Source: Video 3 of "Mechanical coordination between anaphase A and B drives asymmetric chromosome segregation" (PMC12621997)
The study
The authors film live Caenorhabditis elegans embryos from the 1-cell to the 64-cell stage by spinning-disk confocal microscopy, and track chromosomes and spindle poles in 3D over time to measure how they move during anaphase.

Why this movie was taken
It is an example of the tracking in an untreated (control) 32-cell embryo. Top panel: 3D projection of the fluorescence, with mCherry::HIS-58 histone H2B (chromosomes, magenta), GFP::TBG-1 gamma-tubulin (spindle poles, green) and GFP::AIR-2 Aurora B (also green; used as a marker of anaphase onset and the central spindle). Bottom panel: the corresponding Imaris tracking, with chromosomes in cyan and spindle poles in yellow; a colour bar labelled Time is shown. The white box frames the imaged volume, and its viewing angle differs between the first and last frames. One volume of 72 planes, 0.5 µm apart, every 20 s; the printed clock runs from 0 to 280 s. The caption relates timings to anaphase onset, but does not say in which cell. Scale bar 10 µm.

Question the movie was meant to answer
How do chromosomes and spindle poles move, including relative to each other, during mitosis in cells of a 32-cell embryo?

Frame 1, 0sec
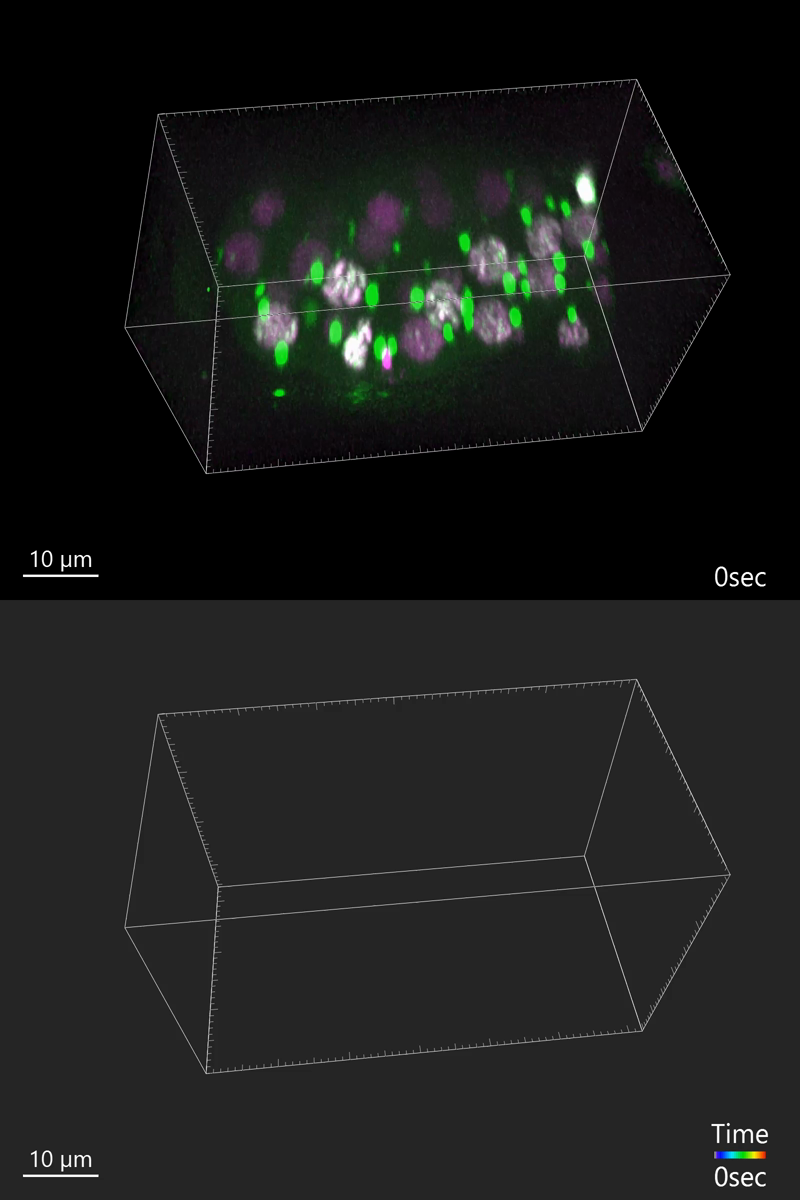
This is a 32-cell C. elegans embryo in which small blastomeres, of different lineages, divide in partly staggered waves. In each dividing cell, two centrosomes marked by gamma-tubulin organise a spindle that captures the holocentric chromosomes, which bind microtubules along their length. Once cohesin is cleaved, sister chromatids can separate in two ways: by moving closer to their poles (anaphase A) or by being carried apart as the poles themselves separate (anaphase B). Tracking both structures in 3D tells these apart. Aurora B coats condensed chromosomes before anaphase, then normally moves to the central spindle, giving an onset marker.

Right now a group of cells is entering mitosis together. Their histone signal is resolved into threads within rounded nuclei, Aurora B overlaps those threads, and large centrosomes sit at the nuclear edges, often on opposite sides, as expected of prophase. One cell has a denser, irregular chromosome mass with strong Aurora B, so it is probably in prometaphase. Other nuclei are smooth, dim and lack obvious Aurora B, consistent with interphase, although depth also dims them. The very compact bright bodies could be polar bodies or tightly condensed chromosomes. I see no clear separating chromatid sets, and no tracks have begun.

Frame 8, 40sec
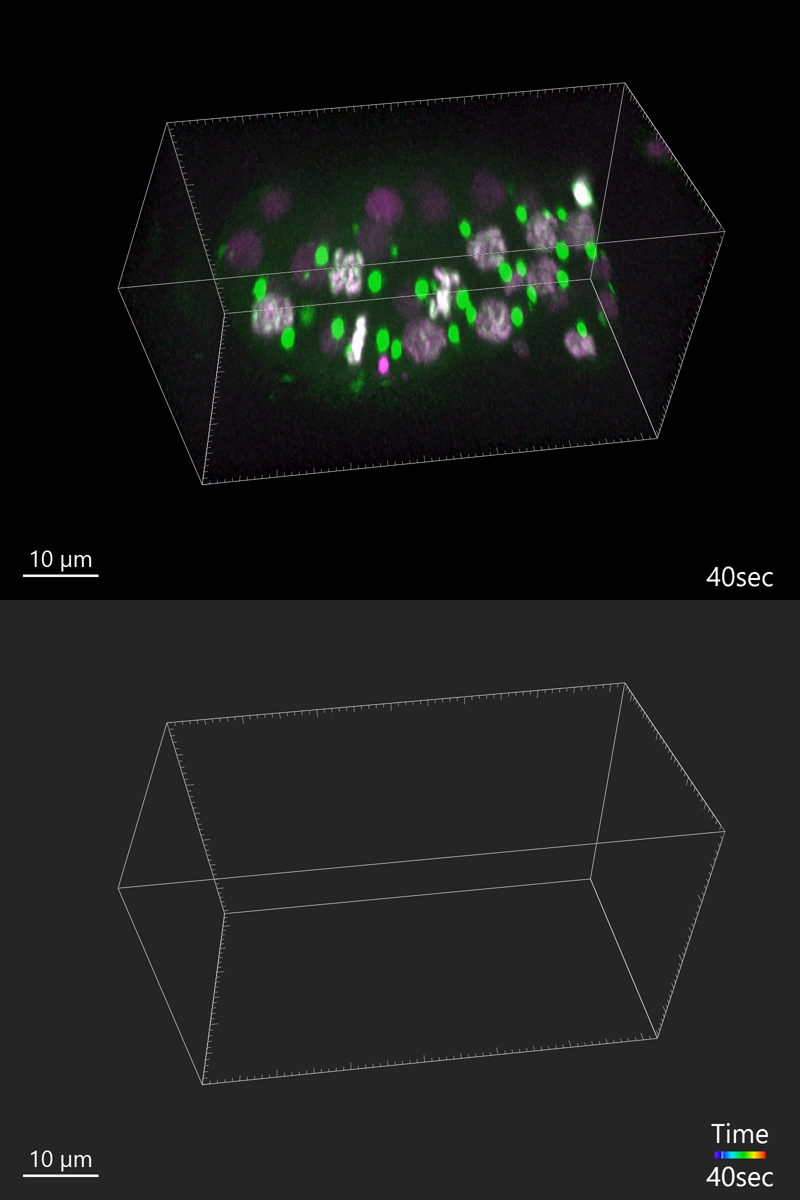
The most advanced cell has now completed congression: its irregular chromosome mass has tightened into a narrow, Aurora B-rich plate across the middle of the spindle, which supports the earlier prometaphase reading. Its two poles stay roughly 6 µm apart in projection, so the chromosomes were rearranged within a spindle of nearly constant length. Kinetochore microtubules and chromosome-associated motors probably drive this, as sister kinetochores become attached to opposite poles.

A neighbouring cell follows by less than a minute. Its rounded nucleus collapses into a ragged band between its centrosomes, implying that its nuclear envelope has opened and microtubules have reached the chromosomes. A third cell's chromosomes are becoming more discrete and compact, likely late prophase to early prometaphase. Several others keep round, threaded nuclei, so the view's slow rotation cannot explain these shape changes.

The compact body beside the plate lacks obvious Aurora B and barely changes, favouring a polar body. No sister sets have separated, and tracking remains empty.

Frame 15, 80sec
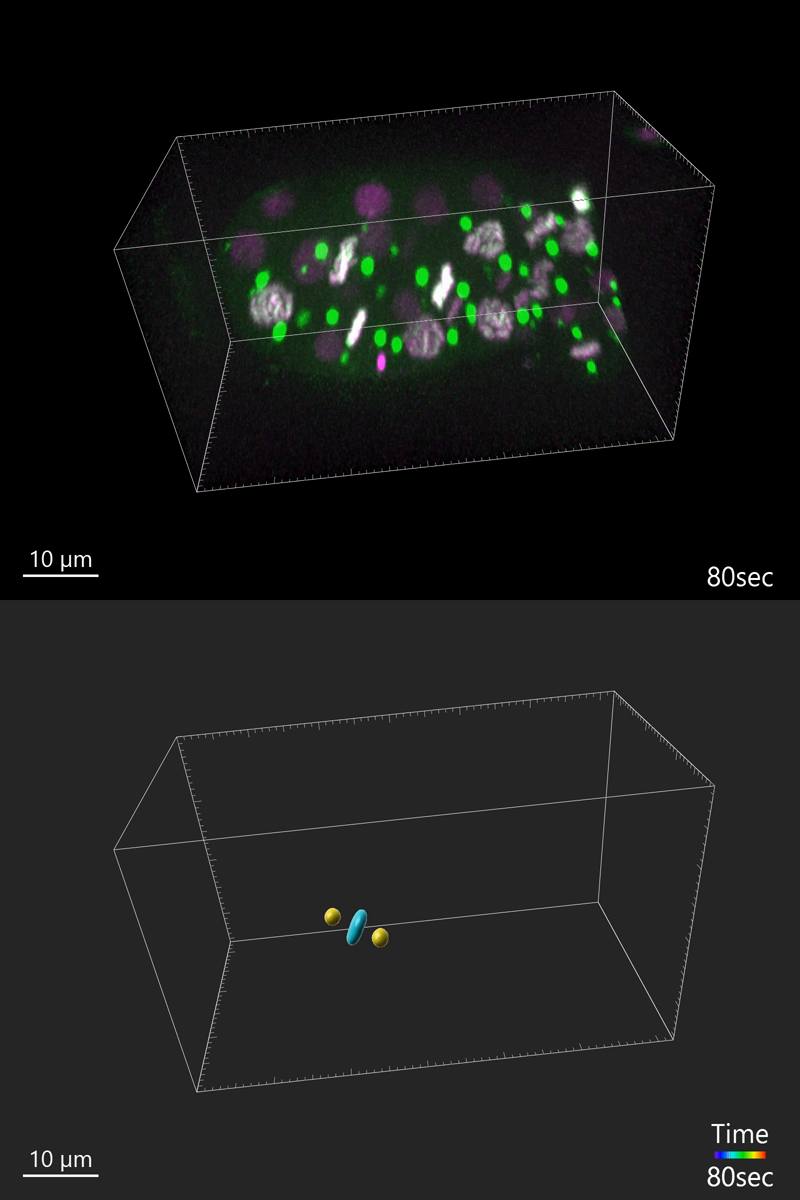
The leading cell is holding in metaphase while its neighbours catch up. Its Aurora B-rich plate remains a single body midway between the poles, so cohesin probably still joins the sisters, and the spindle checkpoint or the time needed to activate the APC/C may be setting this pause. Its poles now lie about 7 µm apart in projection, but with the view rotating this small gain does not show elongation. Tracking starts here, with one chromosome body and two poles giving a pre-anaphase baseline.

The second cell's ragged band has tightened into a compact plate, completing congression. The third cell's nucleus has collapsed into a looser band between its centrosomes, mostly in the last 20 s, and those centrosomes have drawn in from nearly 8 to about 6.5 µm. Toward one end of the embryo, two more nuclei also became irregular bands between their centrosomes in the last 20 s, suggesting closely matched cell-cycle timing there. A tight plate just beyond that end appears to lie outside the embryo's cytoplasm, so it probably belongs to a neighbouring embryo. Other blastomeres keep round, threaded nuclei, so mitotic entry remains staggered. No sister sets have separated.

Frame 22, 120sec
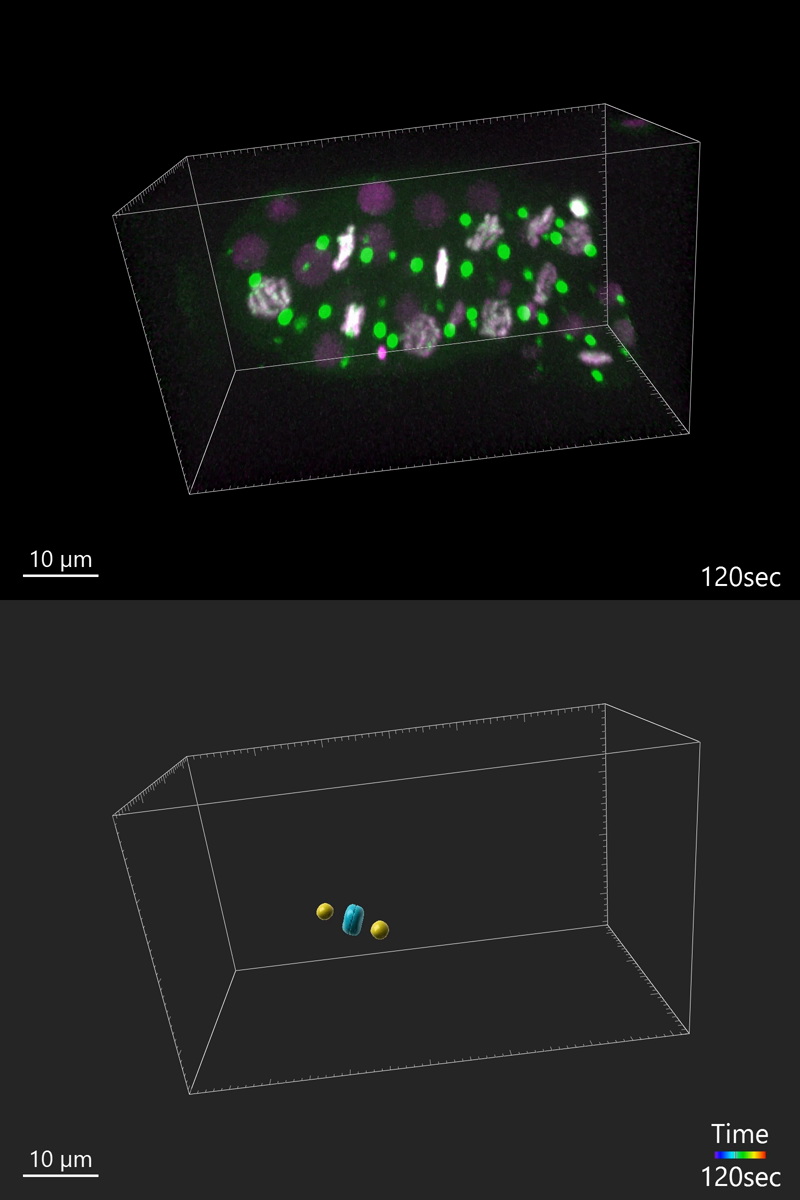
The leading cell has entered anaphase. After staying a single narrow plate through 100 s, its chromosome mass has thickened along the spindle axis by 120 s, and the tracked body now looks like two closely apposed discs. Separase has therefore probably cleaved cohesin within this 20 s window, after at least a minute at metaphase. Viewing angle alone is an unlikely cause, because the second cell's plate looks narrower over the same rotation.

The poles of the leading spindle are now nearly 8 µm apart in projection, up from about 7, hinting at early elongation. The sisters are still too close together to weigh anaphase A against B, and Aurora B has not yet resolved into a separate central-spindle band.

The second cell remains in metaphase and the third's chromosomes are aligning into a tighter but uneven plate. Another cell's round, threaded nucleus has collapsed into an irregular band between its centrosomes, suggesting envelope breakdown and microtubule capture. The wave of mitotic entry is still spreading.

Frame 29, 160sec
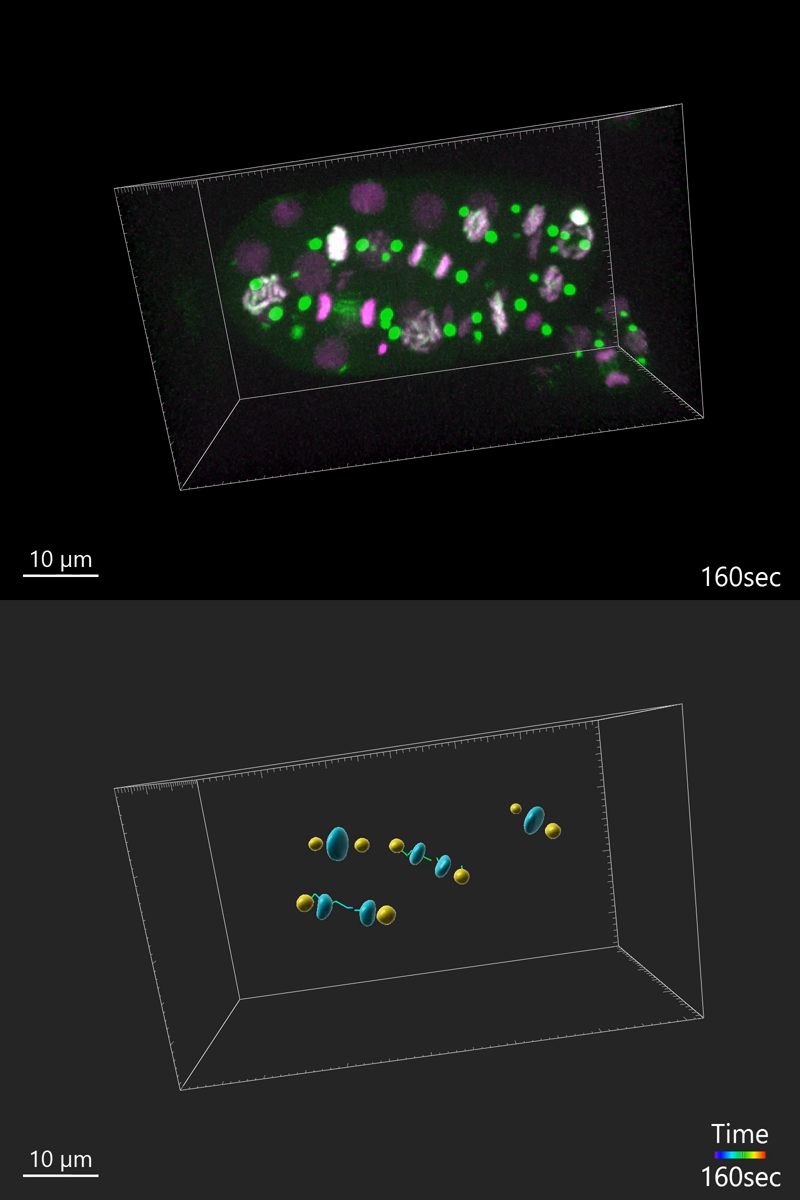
The leading cell confirms anaphase onset near 120 s: its sister sets are about 5 µm apart by 140 s but gain only about 0.6 µm more by 160 s, a fast phase followed by a slow one. Its poles separate from nearly 8 to 10 and then 11 µm in projection, while each set ends about 2.5 µm from its pole, compared with about 3.5 in metaphase. Anaphase B thus appears to contribute most, with anaphase A adding early separation. The shrinking pole-to-chromosome gap could come from kinetochore-microtubule shortening or from midzone microtubules pushing the sisters outward; ablation work in other early C. elegans embryos favours midzone pushing for chromosomes and cortical pulling for poles (PMC13448692). Aurora B has left its chromosomes for fibres between them, marking the central spindle.

The second cell repeats this about 20 s later: its plate starts to split by 140 s and its sisters are nearly 4 µm apart by 160 s, as its poles spread from about 7.5 to 9.5 µm. The third cell keeps a single, thicker, Aurora B-rich plate with poles near 6 µm apart, so metaphase itself does not elongate its spindle. Another cell's threaded nucleus became a plate within 40 s.

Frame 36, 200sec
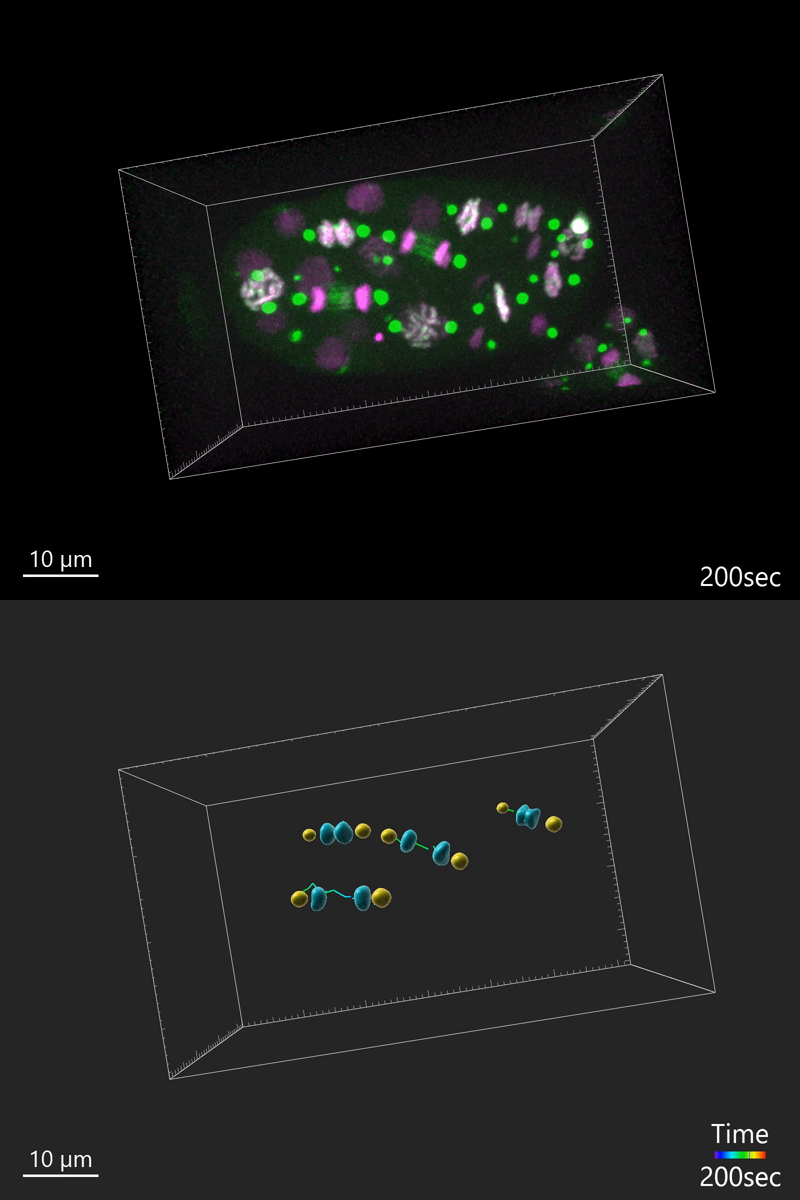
Two more cells have entered anaphase, joining the wave. The third cell's plate is still single at 180 s, but by 200 s its sisters are about 2 µm apart. Its poles move from about 6 to 7 µm apart while each set gets about 0.5 µm closer to its pole, so both anaphase A and B seem to act at the start. Aurora B still overlaps these chromosomes, fitting a very recent onset. The fourth tracked cell shows two closely apposed discs and similar early pole separation, though rotation affects its projected lengths.

The leading spindle has nearly plateaued at about 11 µm, with sisters about 6 µm apart, so its main movement lasted under a minute. The second cell's sisters reach nearly 5 µm while its poles gain only about 0.5 µm, as Aurora B strengthens on fibres between them.

An untracked metaphase plate stays narrow at constant spindle length. Another nucleus loosens into rod-like chromosomes between opposed centrosomes, probably early prometaphase.

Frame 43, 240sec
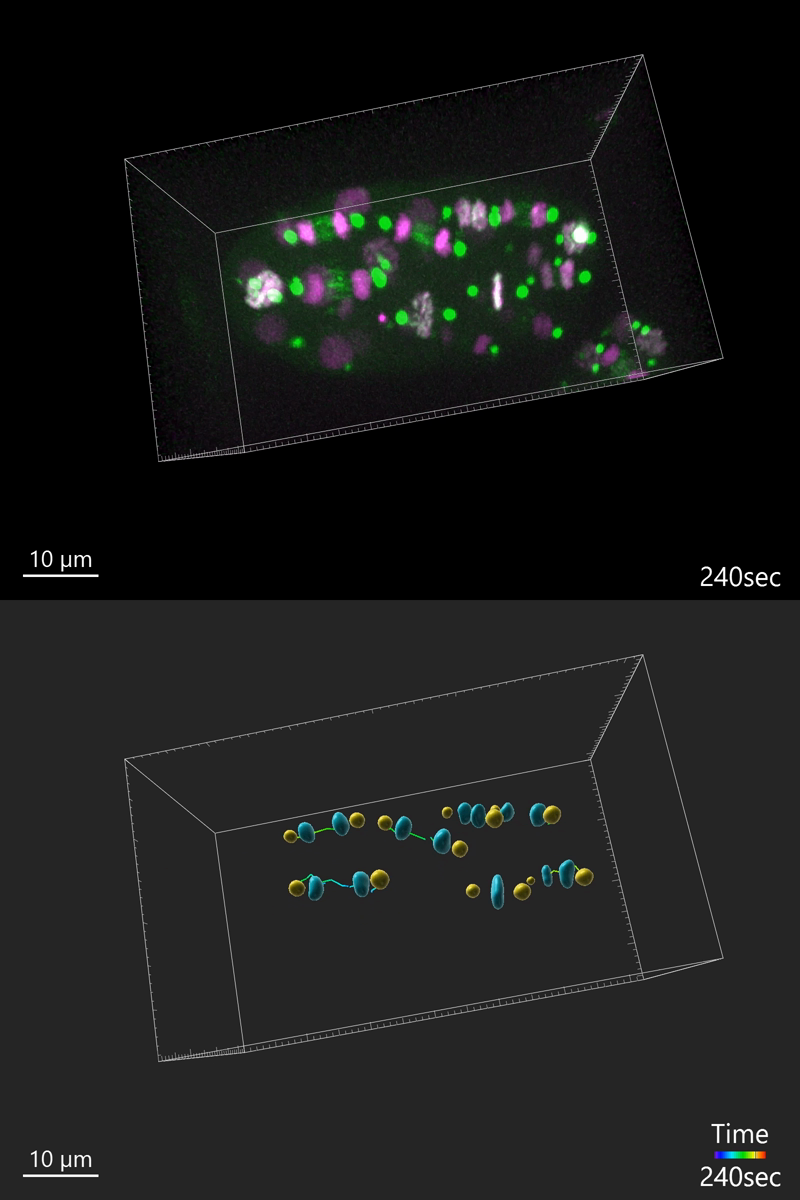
Anaphase is spreading, while the leading cell appears to begin mitotic exit. Its spindle holds near 11 µm with sisters about 6 µm apart, and its histone masses become broader and dimmer while those of younger anaphases stay compact and bright, so this is probably early decondensation. Aurora B remains on the fibres between them.

The third cell's sisters go from about 2 to 4 µm apart in 20 s, then only to 4.7 µm, while its poles spread from 7 to about 9 µm. Anaphase B therefore dominates, and Aurora B has moved to its central spindle. In the fourth cell, sisters reach about 4 µm while its poles stay about 7.5 µm apart in projection, up from under 6 µm in metaphase. Its spindle is strongly tilted out of the view and tilting further as the view turns, so this apparent halt in pole separation is probably foreshortening and does not show a larger anaphase A share.

By 240 s, two more plates have split, with sisters 2–3 µm apart. A nearby plate stays single, narrow and Aurora B-rich, so metaphase continues there. The earlier rod-like chromosomes have gathered into a band, and the threaded nucleus at the opposite end has compacted, probably entering prometaphase.

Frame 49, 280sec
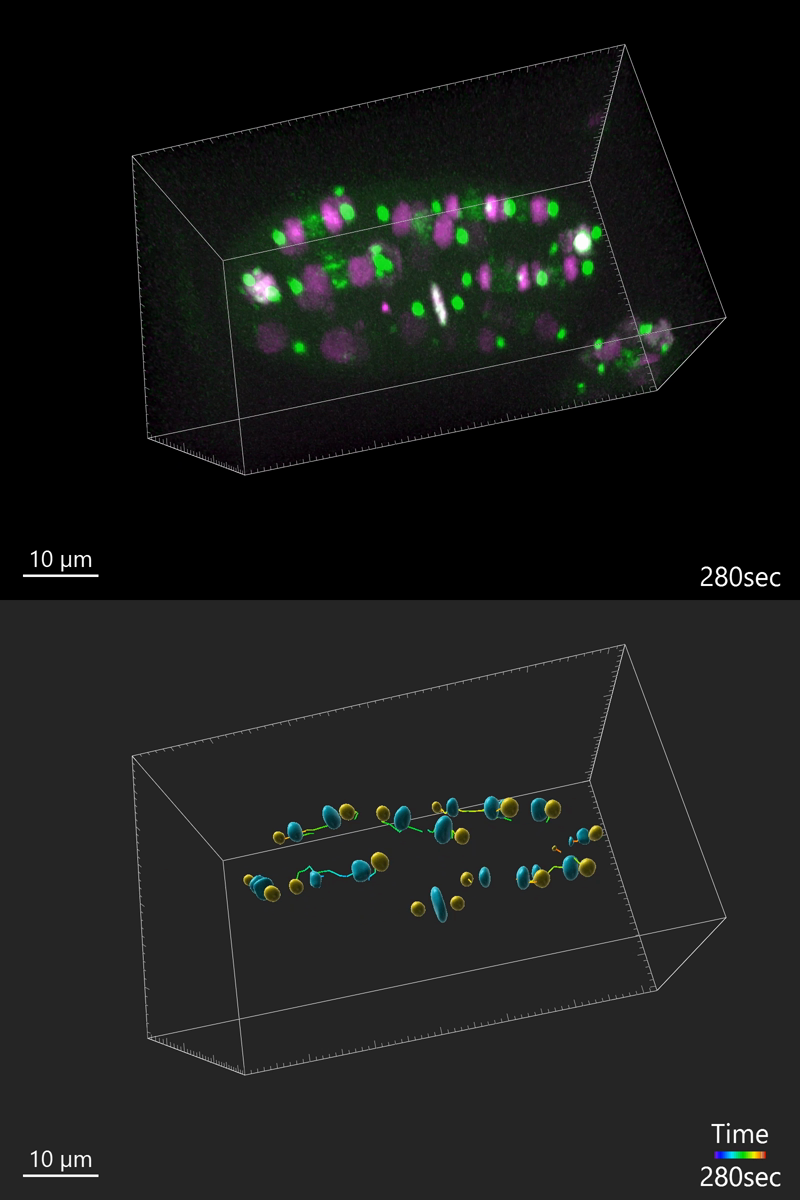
The plate that was waiting in metaphase gives the clearest anaphase of the movie. Its sisters are about 1.5 µm apart by 260 s, then jump to about 5 µm by 280 s. Its poles spread from about 6.5 to 8 to 10 µm, while each set ends nearly 1 µm closer to its pole. Anaphase B therefore supplies about two-thirds of the separation and anaphase A the rest. A neighbour that split by 240 s moves from about 2 to 5 µm with almost no change in pole-to-chromosome distance, so its later movement is nearly all B, allowing for rotation.

The leading and second spindles have plateaued near 11–12 and 11 µm. The leading cell's histone masses are rounder and more diffuse, and the second cell's have followed since 260 s, about the same lag as between their anaphase onsets. This supports decondensation, while Aurora B persists between them, probably on bundled central-spindle microtubules.

Beside the bright compact body at the embryo's end, tracking now places another cell just inside anaphase, its sisters less than 2 µm apart, though the bright body hides part of its chromatin. Entry into mitosis also continues: the rod-like chromosomes now form a tight Aurora B-rich plate without spindle elongation, and the threaded nucleus at the opposite end has collapsed between its centrosomes, consistent with prometaphase.

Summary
Blastomeres of this embryo pass through mitosis in a staggered wave. At 0 s several nuclei hold threaded, Aurora B-positive chromosomes between opposed centrosomes, while dim, smooth nuclei appear to be in interphase. After probable envelope breakdown, chromosomes collapse into bands and align as plates. Motors and kinetochore microtubules probably drive this while cohesin holds sisters together. The leading cell has a plate by 40 s and stays in metaphase until anaphase onset near 120 s. The second splits by 140 s, the third and fourth by about 200 s, others by 240–260 s, and one more just by 280 s. In the anaphases followed longest, sisters separate mainly within 20–60 s and then slow. Poles spread from about 5–7 µm in metaphase to 9–12 µm, and Aurora B moves from chromosomes to the central spindle. From 240 s the leading cell's chromatin becomes broader and more diffuse, probably decondensing, and the second cell's follows; one late cell is still in metaphase at 280 s. A separate group of cells beyond one end belongs to a neighbouring embryo, one of whose cells also divides.

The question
The movie answers this partly. Before anaphase, chromosomes stay midway between poles about 7 µm apart in the leading cell (80 s) and 5–6 µm in several others. In the leading cell, the poles then spread to about 11 µm by 160 s, sisters separate by about 6 µm, and each set moves about 1 µm closer to its pole. Pole separation thus supplies roughly two-thirds of the movement and chromosome-to-pole motion one-third. Both start early, then nearly plateau (160–280 s). Other cells also elongate, but their shares vary in projection. The view turns by about 75° around the embryo's long axis, which barely affects spindles lying along that axis but foreshortens tilted ones; perspective adds an error of roughly 10%, and sampling is every 20 s. Exact speeds and the order of A and B need the 3D tracks. The movie does not identify the forces; ablation in other early C. elegans embryos points to cortical pulling on the poles and midzone microtubules separating the chromosomes (PMC13448692).

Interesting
Centrosomes draw together as chromosomes align. In the third cell their spacing falls from about 8 to 6.4 µm (0–80 s), in the late-aligning cell from about 7.5 to 5.2 µm (200–280 s), and in a cell that splits by 240 s from 8 to under 5 µm (0–180 s). An approximate correction for the turning view leaves the shortening in all three. Kinetochore attachment may pull poles inward once the nucleus stops holding them apart. My confidence in the shortening is fairly high, in its cause low. Measure 3D distances from envelope breakdown, with and without kinetochore depletion.

Whether the anaphase A share differs between cells stays open. The fourth cell's sisters seem to separate with little pole movement after 200 s, but its poles had already gained over 1.5 µm and its spindle is steeply tilted, so foreshortening is the likelier explanation. Compare identified cells across embryos in 3D.

Two compact bodies persist almost unchanged: one near the leading spindle lacks obvious Aurora B, while one at the embryo's end keeps strong signal, as does a polar-body-like mass at one end of the zygote in the same study. They may be polar bodies that differ in Aurora B retention. Confidence is low, since autofluorescence could contribute. Follow them from meiosis and image embryos lacking GFP::AIR-2.

